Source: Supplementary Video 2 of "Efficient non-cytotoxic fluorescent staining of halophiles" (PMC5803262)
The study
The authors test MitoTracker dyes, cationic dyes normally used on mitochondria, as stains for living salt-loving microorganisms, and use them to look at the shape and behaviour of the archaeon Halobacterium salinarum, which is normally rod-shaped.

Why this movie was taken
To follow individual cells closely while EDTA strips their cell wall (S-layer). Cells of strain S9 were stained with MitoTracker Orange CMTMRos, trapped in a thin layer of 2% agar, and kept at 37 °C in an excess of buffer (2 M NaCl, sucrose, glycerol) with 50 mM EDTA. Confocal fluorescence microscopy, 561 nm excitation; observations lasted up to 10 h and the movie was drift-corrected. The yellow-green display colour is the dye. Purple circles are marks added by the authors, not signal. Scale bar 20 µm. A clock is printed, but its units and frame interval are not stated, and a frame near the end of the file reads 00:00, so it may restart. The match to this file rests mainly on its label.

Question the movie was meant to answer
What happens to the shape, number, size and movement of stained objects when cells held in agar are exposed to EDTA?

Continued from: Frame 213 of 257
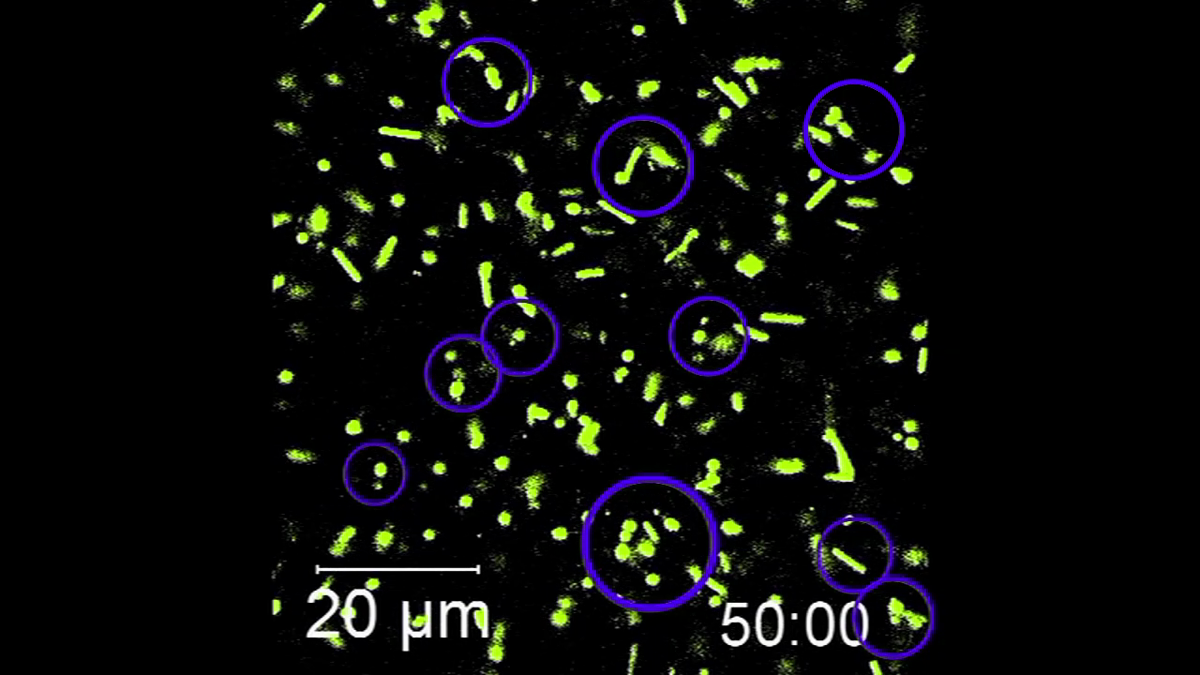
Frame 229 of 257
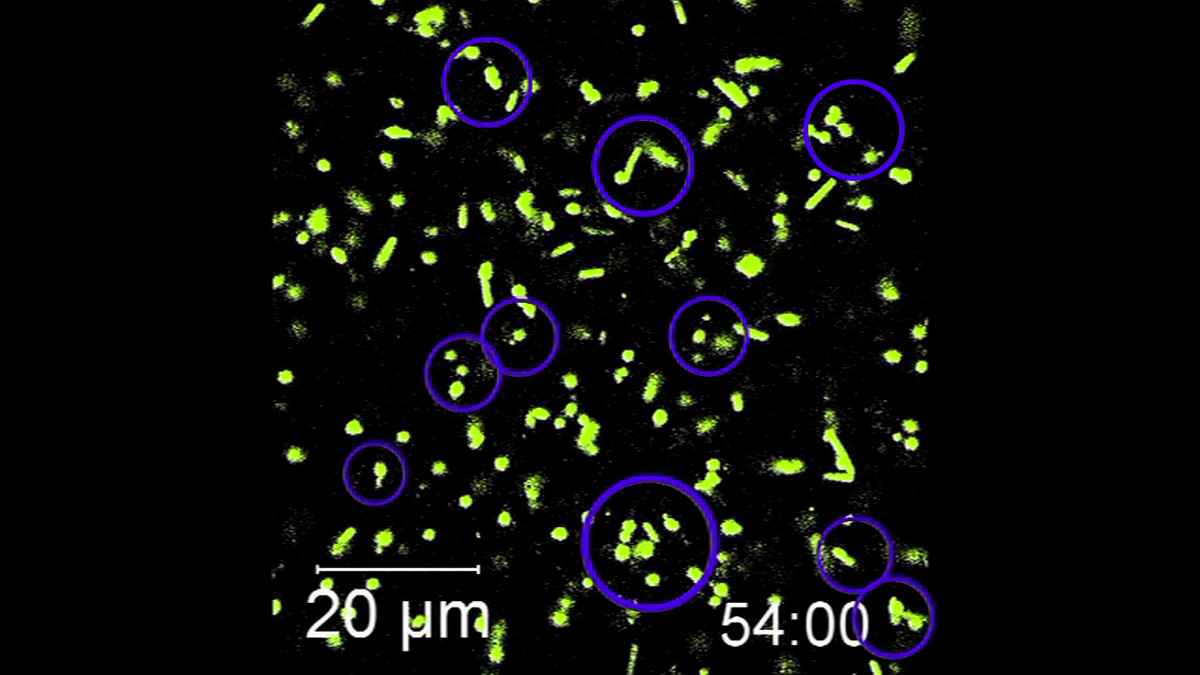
More *H. salinarum* cells lose their rods, and several are caught midway at 54:00, so membrane tension seems to be drawing them in against a wall that yields unevenly. The straight rod in the lower-right ring lasts to 53:00, then is only about two-thirds as long and thicker. The 5 µm rod beside the ring right of centre shortens by 53:00 into one plump body. It shows no pinch, so length alone does not decide whether a cell fragments.

Rounding again can start at one end. The diagonal rod in the middle of the field gathers into a body at its upper end by 51:00, leaving a thin tail, and a rod at the left becomes a sphere near one of its former ends. An upright rod at the right edge is a sphere by 54:00, long after a horizontal rod about 4 µm away had rounded, so its wall was more durable rather than immune.

The large V and several straight rods still resist. Microspheres stay mobile beside rounded cells that do not move: in the lower-left ring one touches its cell at 51:00, stands apart at 52:00–53:00 and touches again at 54:00, and in the ring right of centre one shifts by about 0.8 µm from 51:00 to 52:00. Contact followed by separation means that touching bodies need not have fused.

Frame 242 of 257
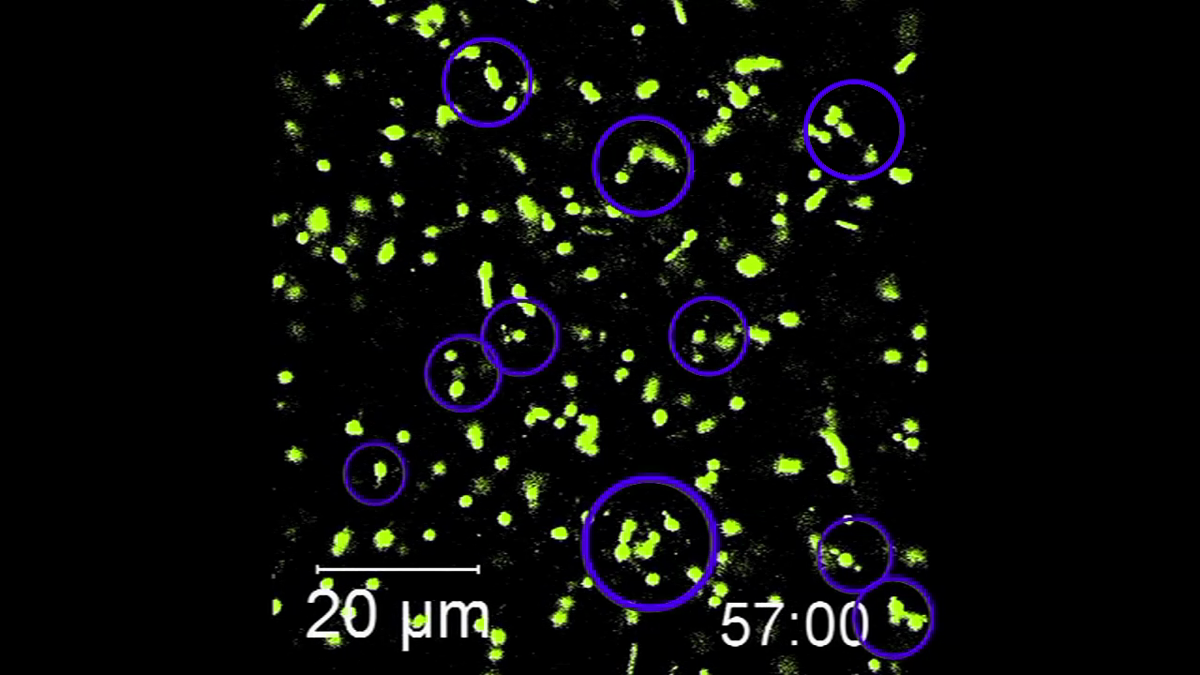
The walls of many remaining *H. salinarum* rods now fail within three clock steps. Several mid-field rods are spheres by 57:00, and the rod below the upper-right ring is shorter and thicker.

The long-lasting V separates at its corner by 55:00. Its short arm rounds by 56:00 while the long arm remains extended and curved, so these were probably two abutting or joined cells with separate breaking points.

The angled group in the upper-middle ring now looks like a dumbbell, but probably not because one cell fills both ends. The knob at its lower end has been there since 39:00 with little change, and only the upper end newly swells at 56:00, as the rod draws up and leaves a thin strand that is broken by 57:00. Two neighbours, one already round and one rounding late, fit better than a single rod pinching, though a membrane link between them is possible.

The half-shortened cell in the lower-right ring becomes a sphere by 55:00, with small bodies near both ends of its former axis that change position by 57:00, as expected if surplus membrane is shed into the space the rod left. In the ring right of centre two small bodies show at 55:00, so one cell may release more than one microsphere.

Rounding can also stall: the mid-field body with its thin tail and the knobbed rod left of centre barely change. A few straight rods persist.

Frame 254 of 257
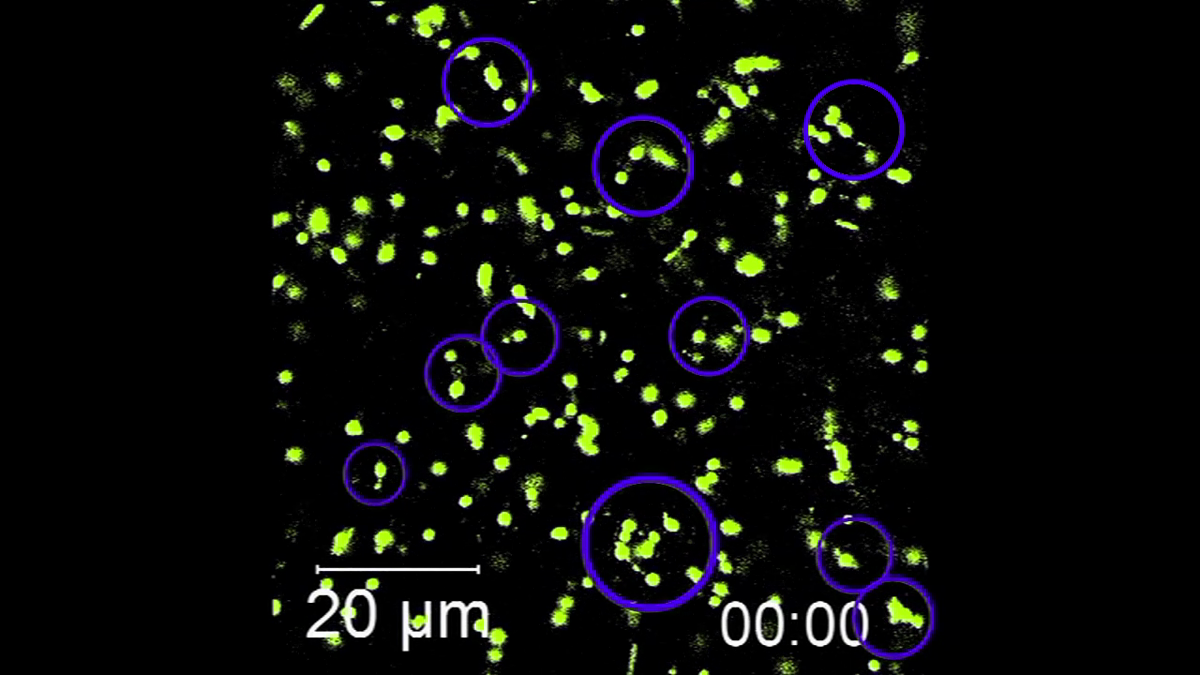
Tension keeps reshaping the remaining *H. salinarum* rods as their walls yield, and one cell I described as stalled was only paused. The knobbed rod left of centre, about 5–6 µm long at 57:00, is shorter by 59:00 and a plump body about 4 µm long now. The half-shortened rod below the upper-right ring is round by 58:00, and the short rod near the upper-right edge is compact by 59:00. The V's former long arm shortens as its upper end fades, perhaps by breaking up or leaving focus. Above the large ring, a blurred rod rounds at 58:00, and a sphere beside it that had been dim brightens, probably by coming back into focus.

Microspheres still move. In the upper of the two lower-right rings, small bodies touch their sphere at 58:00, one stands clear at 59:00, and contact returns at the end; in the left-of-centre ring, the mobile body lies beside the upper sphere at 59:00 and has faded there by the end. Touching is therefore reversible and fusion is unproven, also in the lower ring where larger bodies look merged.

The clock passes from 59:00 to 00:00, so it probably counts minutes and dropped an hour, as minute-and-second clocks in the paper's other movies suggest. If so, about four in five rods became spheres or fragments within an hour, after a first rounding near ten minutes. Dye remains in most bodies without widespread lysis, and a few thin rods still resist.

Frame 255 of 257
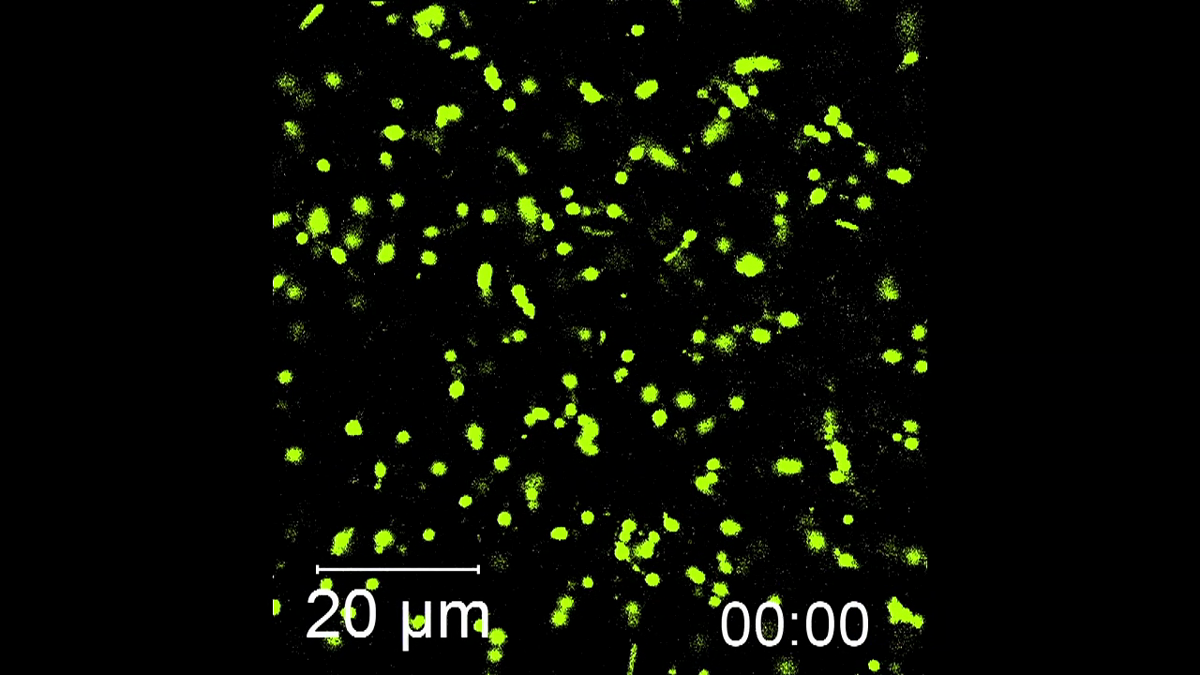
The *H. salinarum* cells show no new response: every body keeps its shape and place, and the clock still reads 00:00. This is probably the same moment shown again without the authors' rings, so it is not independent evidence that rounding has stopped.

With the rings gone, more of the end state is visible. A chain of touching bodies lies left of centre, where a ring had cut across it, and single spheres appear where ring outlines had covered them. The chain could be one long cell divided into lobes or several rounded neighbours held together by the agar; this view cannot separate them. The lobed bodies at the lower right also remain joined in outline, so fusion is still unproven.

Most cells are now stained spheres or small clusters. A few straight rods, such as those near the upper-left corner and bottom edge, and the mid-field body with its thin tail show that wall failure is still incomplete.

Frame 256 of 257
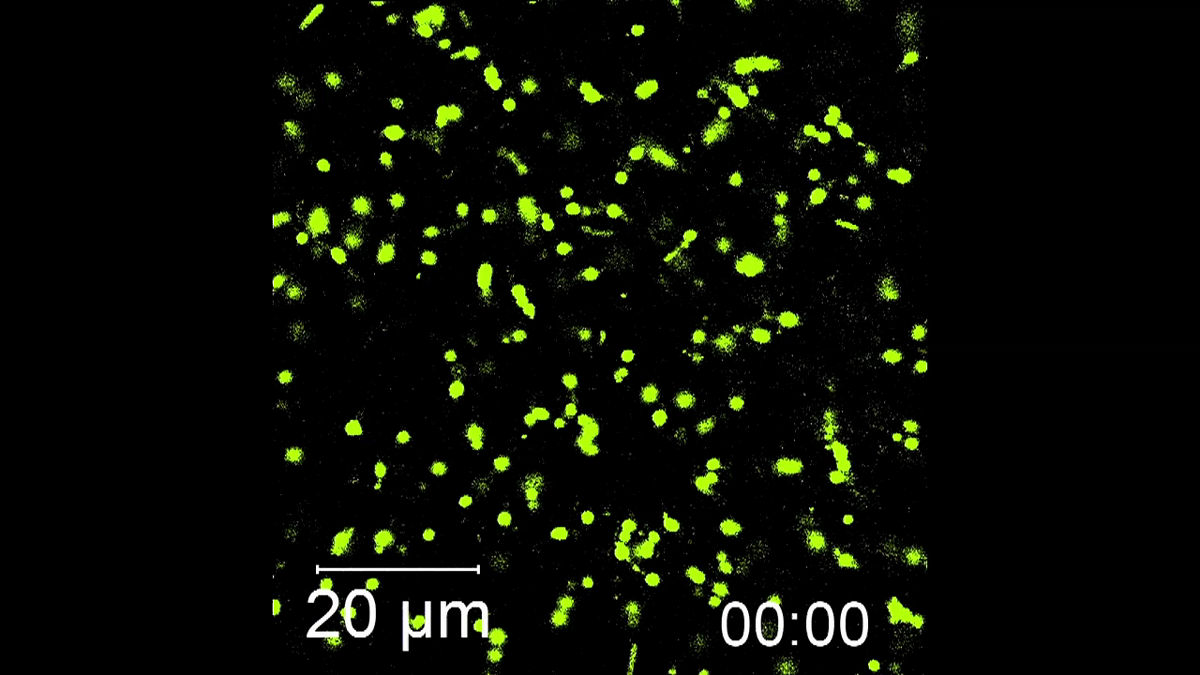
The *H. salinarum* cells show no further change. The spheres, the lobed chain left of centre, the tailed mid-field body and the few remaining rods all keep their form, and the clock stays at 00:00. Even the fine speckle of dye around the out-of-focus bodies looks the same, so this is almost certainly the same image held on screen rather than a later observation. It therefore cannot show whether the spheres are stable, whether touching bodies go on to fuse, or whether the last rods eventually yield to EDTA.

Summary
*Halobacterium salinarum* appears to keep its rod shape by means of an S-layer lattice that, from other work, divalent cations help hold together; EDTA also strips the S-layer from other haloarchaea and yields spheroplasts (PMC8875312, PMC6607943). EDTA presumably removes those cations until membrane tension overcomes the weakened lattice. Clock values are probably minutes. From 00:00 to 08:00 the stained rods, mostly 2–6 µm long, hold their form. The first rounding appears by 10:00, and isolated cells follow to about 31:00, with no wave through the agar. Many more round from 34:00: of 47 well-separated rods, 3 had lost their form by 31:00, about half by 50:00 and 39 by the final 00:00, probably one hour. Some change within one clock step; others pass through stubby or knobbed stages. Some rods become single spheres, others two or more bodies. Small microspheres also appear beside rounding cells, often where the rod had been, and move while rods and spheres stay put. Most bodies keep dye, so widespread lysis is not evident, though retained dye does not prove viability.

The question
Shape: rods become spheres, though not all do. Size: rods several micrometres long become bodies mostly about 1.2–2.3 µm across, and the microspheres look about 0.5–1 µm across; volume cannot be judged from one focal plane and a near-saturated display. Number: single apparent rods can give several bodies, and microspheres add to the count, but joined cells and focus changes prevent a reliable total. Movement: rods and spheres do not swim or tumble and stay where they formed. Microspheres are mobile in the agar, as the authors' legend states: in the ring right of centre one moves about 0.4 µm per clock step, up to 0.8 µm, against about 0.05 µm for the sphere beside it. This is probably diffusion in spaces left by the rods; the frames are too far apart to tell it from active movement. Fusion is unproven, since contacts come and go. The movie has no EDTA-free control. In the paper's bleaching movie, rods in growth medium stay rod-shaped for about 16 minutes of imaging, a weak control because it is shorter and uses another medium.

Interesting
1. Neighbours in nearly the same EDTA round many minutes apart: one of two parallel rods rounds by 17:00, its partner only at 47:00–48:00. Rounding times of nearest neighbours are no more alike than chance, and longer rods do not clearly resist longer. Wall age or S-layer integrity may set each cell's threshold. The spread is clear, its cause a guess. Label S-layer glycoprotein by age, apply EDTA by fast perfusion and compare rounding times with an EDTA-free control.

2. Microspheres appear beside rounding rods from 23:00 and move within the vacated outline. Surplus membrane could pinch off as the rod shortens, and the gel could keep a rod-shaped channel too narrow for the sphere but wide enough for the fragment. Movement is clear; shedding is likely; the channel is a guess. Fast z-stacks with membrane and DNA stains would show their birth and contents, tracking at tens of frames per second would test for confined diffusion, and a softer or denser gel should change their range.

3. Some rods leave two fixed bodies: a straight rod of nearly 7 µm near the right edge becomes a sphere with a 1 µm companion by 48:00. Others bulge first at one end, and a mid-field body keeps a thin tail from about 51:00 to the end. The wall may fail locally and the freed membrane cylinder may pinch. Confidence is low to moderate, because abutting cells can look alike, as in the upper-middle ring. Two-colour S-layer and membrane super-resolution imaging could test whether lattice loss precedes the bulge; bleaching one end beforehand would test for continuous cytoplasm.

